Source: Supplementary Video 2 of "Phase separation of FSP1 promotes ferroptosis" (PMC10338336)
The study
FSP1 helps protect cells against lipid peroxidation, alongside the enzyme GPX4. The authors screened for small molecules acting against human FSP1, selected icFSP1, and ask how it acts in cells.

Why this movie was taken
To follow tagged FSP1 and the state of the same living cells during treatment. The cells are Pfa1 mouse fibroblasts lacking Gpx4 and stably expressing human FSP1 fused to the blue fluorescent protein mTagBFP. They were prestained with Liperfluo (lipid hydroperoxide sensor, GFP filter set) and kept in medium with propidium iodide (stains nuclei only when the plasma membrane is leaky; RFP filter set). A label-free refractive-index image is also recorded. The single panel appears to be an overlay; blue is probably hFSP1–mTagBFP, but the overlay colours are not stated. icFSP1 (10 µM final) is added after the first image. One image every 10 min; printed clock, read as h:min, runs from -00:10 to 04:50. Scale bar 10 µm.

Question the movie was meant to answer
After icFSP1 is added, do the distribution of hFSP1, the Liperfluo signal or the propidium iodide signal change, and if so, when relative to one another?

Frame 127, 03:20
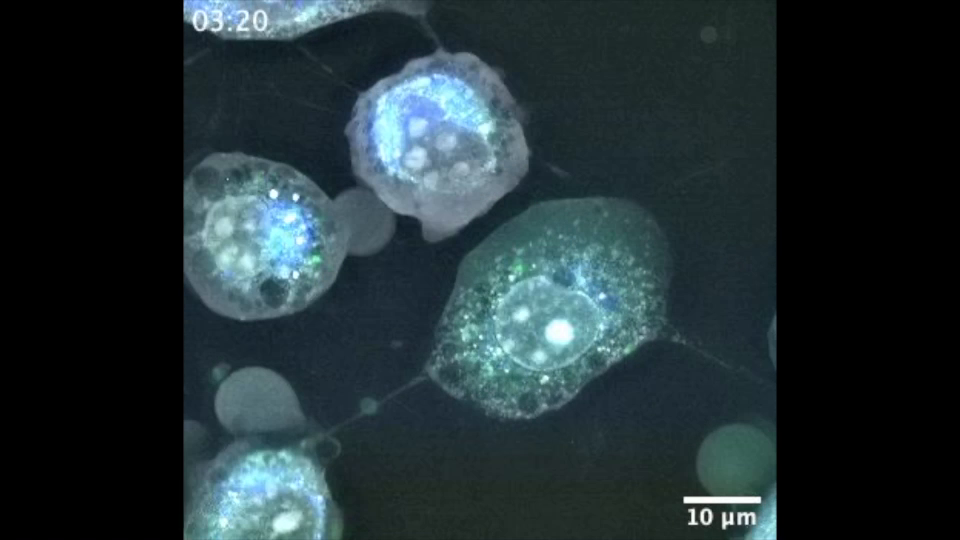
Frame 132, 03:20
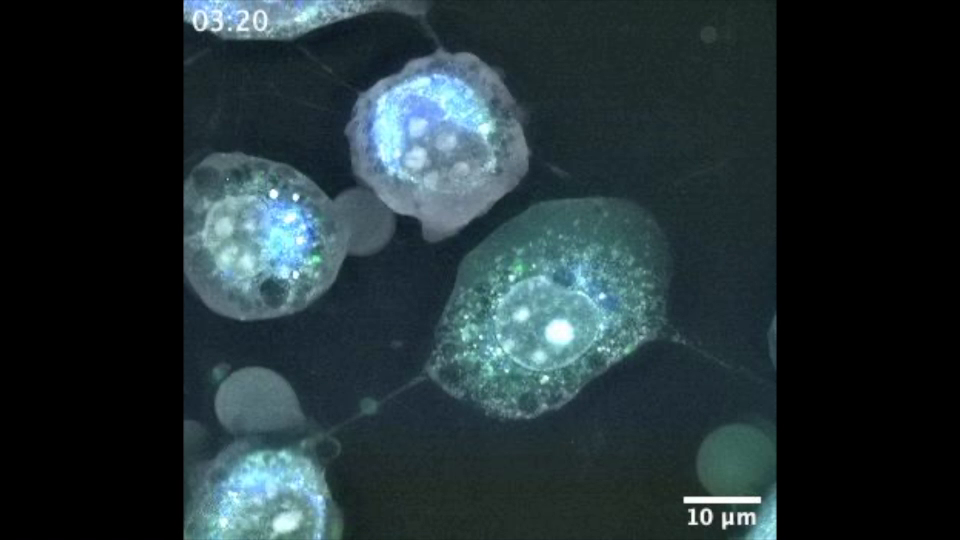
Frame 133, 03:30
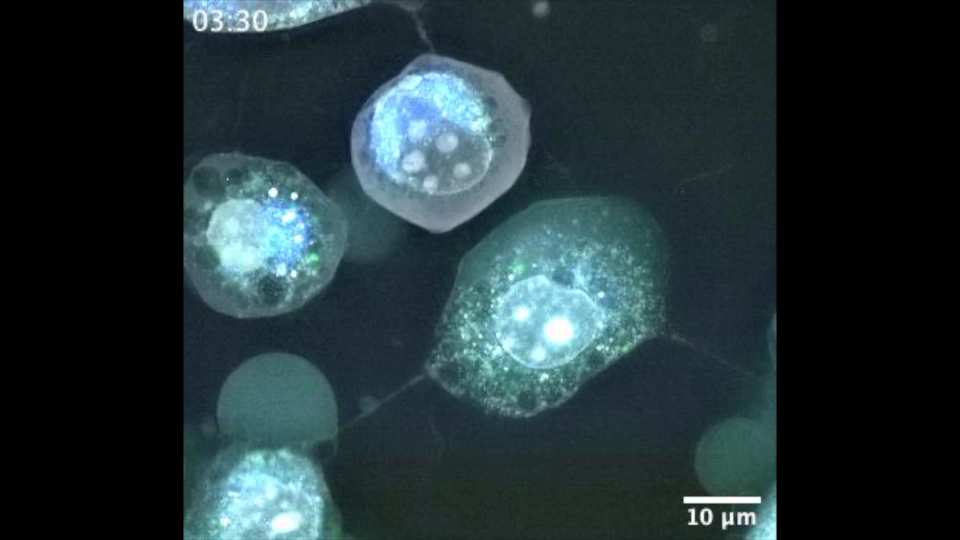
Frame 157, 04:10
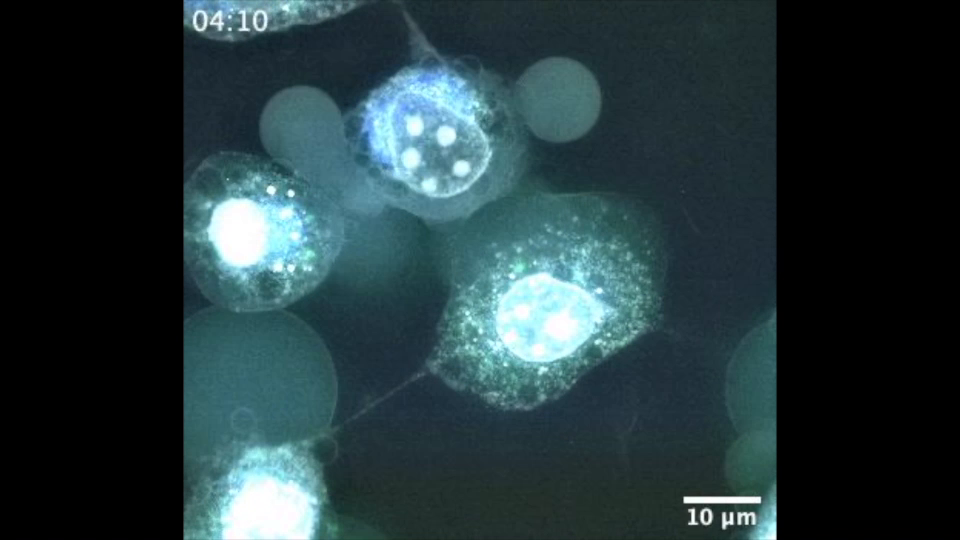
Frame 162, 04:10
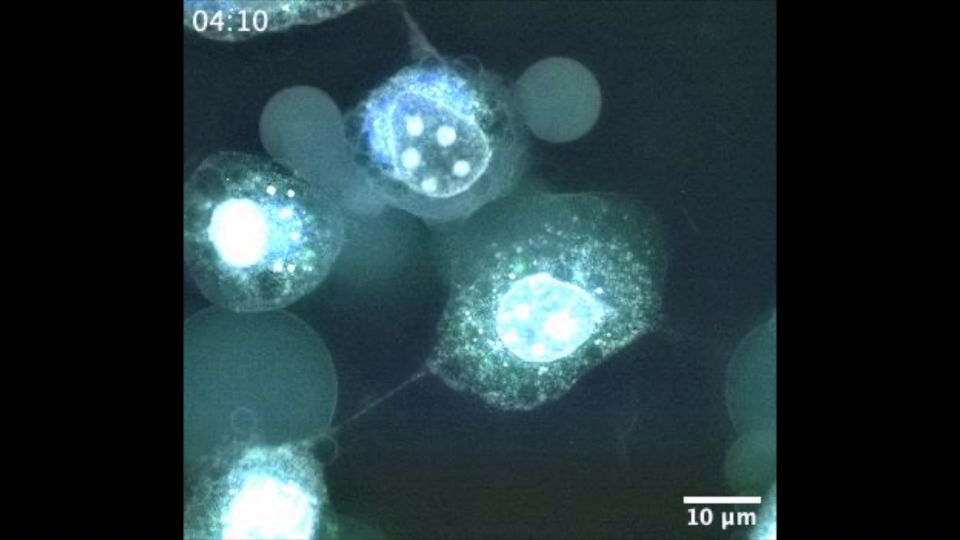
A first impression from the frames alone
Balloons form unlabelled, then gain the diffuse Liperfluo-like signal when the same cell's nucleus starts to stain. Seen: the lower cell's balloon has almost no dye tint at 03:20 and is tinted at 03:30, when its nucleus stains. The edge cell's balloon follows the same timing. The upper cell's balloons appear at 03:50, stay nearly untinted at 04:00, and gain tint at 04:10-04:20, when its nucleoplasm first turns upward. This pairing holds cell by cell despite a 40-50 min difference in timing. Inference: the diffuse late signal may mark barrier loss (dye or mTagBFP released into the cytosol, or propidium iodide binding cytosolic RNA) rather than new lipid oxidation at that site. If so, the large Liperfluo jump at 03:20 would be a consequence of leakage, and only the slow early perinuclear rise would report peroxidation before failure.

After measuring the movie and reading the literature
Dying cells' balloons turn green late
In this one movie, dying cells blow up balloons that start almost free of dye colour and gain a diffuse green tint within about 20 minutes, usually before the nucleus takes up the death dye, and the movie cannot show whether that tint is leaked dye or new lipid oxidation.

Cells dying by ferroptosis in this movie blow out large clear balloons. The first reader proposed that these form without dye signal, gain a diffuse green tint when the same nucleus begins to stain with propidium iodide (PI), and that the last Liperfluo jump therefore reflects leakage and not oxidation.

The deciding controls (no PI, no Liperfluo, digitonin, raw channels) do not exist here, and the three other movies opened lack these dyes. Everything below rests on one field and 31 images taken 10 min apart.

Seen: 4 of 5 balloons start near live-cytosol colour and then become tinted; the fifth was already partly tinted when first visible. A central cell without a balloon gains the same tint in its lamella, so the change involves the cytosol and is not special to balloons. It also reaches nucleoplasm, and blue rises with green.

The timing differs from the first reading. Half-rise of the tint comes before half-rise of nuclear red by about 11-23 min in 3 of 4 cells (upper, lower, central); in the edge cell they coincide, and nuclear red began slightly before its defocused balloon. The upper balloons have nearly half their tint at 4:00, when nuclear red is lowest. In that cell the cytosol tints about 15 min before the balloons, at 2 of 2 rim positions, though neighbour glow may contribute.

I tested whether tint tracks loss of refractive index, an independent hint of dilution or leak. It does not, step by step: correlations ran from -0.45 to 0.29 in seven regions. The leak reading therefore lacks positive support from this movie. An oxidation burst just before rupture fits about as well, and the paper's separate C11-BODIPY assay shows real, liproxstatin-sensitive oxidation. Crosstalk probably contributes in nuclei, where Liperfluo, BFP and PI panels match. In balloons it is disfavoured but not excluded, since the colour budget fails clearly at one assumed ratio and only in half the regions at another.

The paper prints the 240-min balloons in Fig. 2e without comment and reports gradual Liperfluo increase until PI positivity. PMC8167089 already describes oxidation before PI, a swelling bleb and dye loss at breakdown in fibroblasts. What is left is a small timing description and a caution: late, diffuse Liperfluo signal should not be read as local oxidation without controls. The paper's early ordering of condensates before Liperfluo is not affected.

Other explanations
1. Terminal oxidation burst: Liperfluo is oxidised throughout the cell just before rupture. For: tint leads nuclear PI by about 11-23 min in 3 of 4 cells; perinuclear signal was already present; an independent C11-BODIPY assay in the same cell background shows liproxstatin-blocked oxidation with icFSP1 (Extended Data Fig. 3k). Against: blue also rises; the signal is diffuse and reaches nucleoplasm. Likelihood 0.35.

2. PI crosstalk into green. For: nuclei and nucleoli are bright in green, blue and PI panels together. Against for balloons: with the nuclear green:red gain (1.38-1.48), crosstalk at a ratio of 1.4 needs more RI loss than available in 4 of 4 regions. At 1.6 only 2 of 4 clearly exceed it, one is equal and one just under, so this is not exclusion. It assumes a linear overlay. The PI panel is almost black in the upper cell at 240 min while Liperfluo is diffuse. Likelihood 0.15.

3. Unmasking by grey RI loss, thickness or out-of-focus glow. For: haze builds between cells, the edge balloon defocuses, and balloons thicken as they grow. Against: G-R removes neutral grey; tint does not follow RI step by step; the isolated upper right balloon rises against dark background. Likelihood 0.1.

4. Released mTagBFP or autofluorescence. Could explain part of the blue, not the green. Likelihood 0.05.

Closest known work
PMC8167089 (opened), nearest: single-cell timing in ferroptotic NIH-3T3 fibroblasts. Lipid oxidation (C11-BODIPY), Ca2+ and rounding precede PI; a single swelling bleb is followed by complete membrane breakdown and loss of Fluo-4 dye. Same: order, swelling bleb, late PI. Left as new: per-cell timing of diffuse Liperfluo-channel tint in balloon, cytosol and nucleus, in four cells of one field.

PMC10987646 (opened in part): ballooning in ferroptotic macrophages, NINJ1, progressive small-dye uptake. No oxidation dye followed within balloons in the passages read.

PMC10657445 (opened in part): NINJ1 and swelling; C11-BODIPY flow excludes Sytox Blue-positive cells, so dead cells are already kept out of such readings.

PMC6294780 (opened in part): pyroptotic balloons concomitant with integrity loss.

PMC12500960 (opened in part): late ferroptotic gaps admit dyes that bind inside.

PMC9400630 (abstract only): live-cell ferroptosis imaging with another probe.

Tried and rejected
- Tint simultaneous with nuclear staining: holds in 1 of 4 cells.
- My first-draft claim that tint follows RI loss: step-by-step correlations were near zero or mixed in 7 regions. Withdrawn.
- PI crosstalk as sole source in balloons: disfavoured, not excluded.
- RI unmasking or dilution alone: disfavoured.
- Ranking blue tint by FSP1-BFP level: too few cells, regions badly matched.
- Lower-balloon fits and last upper-balloon fit: unreliable, not used.
- A third upper-cytosol position overlapped organelles: not used.
- Top-edge cell as an unruptured control: nucleus off frame, rim also greens.
- Replication: wrong channels.

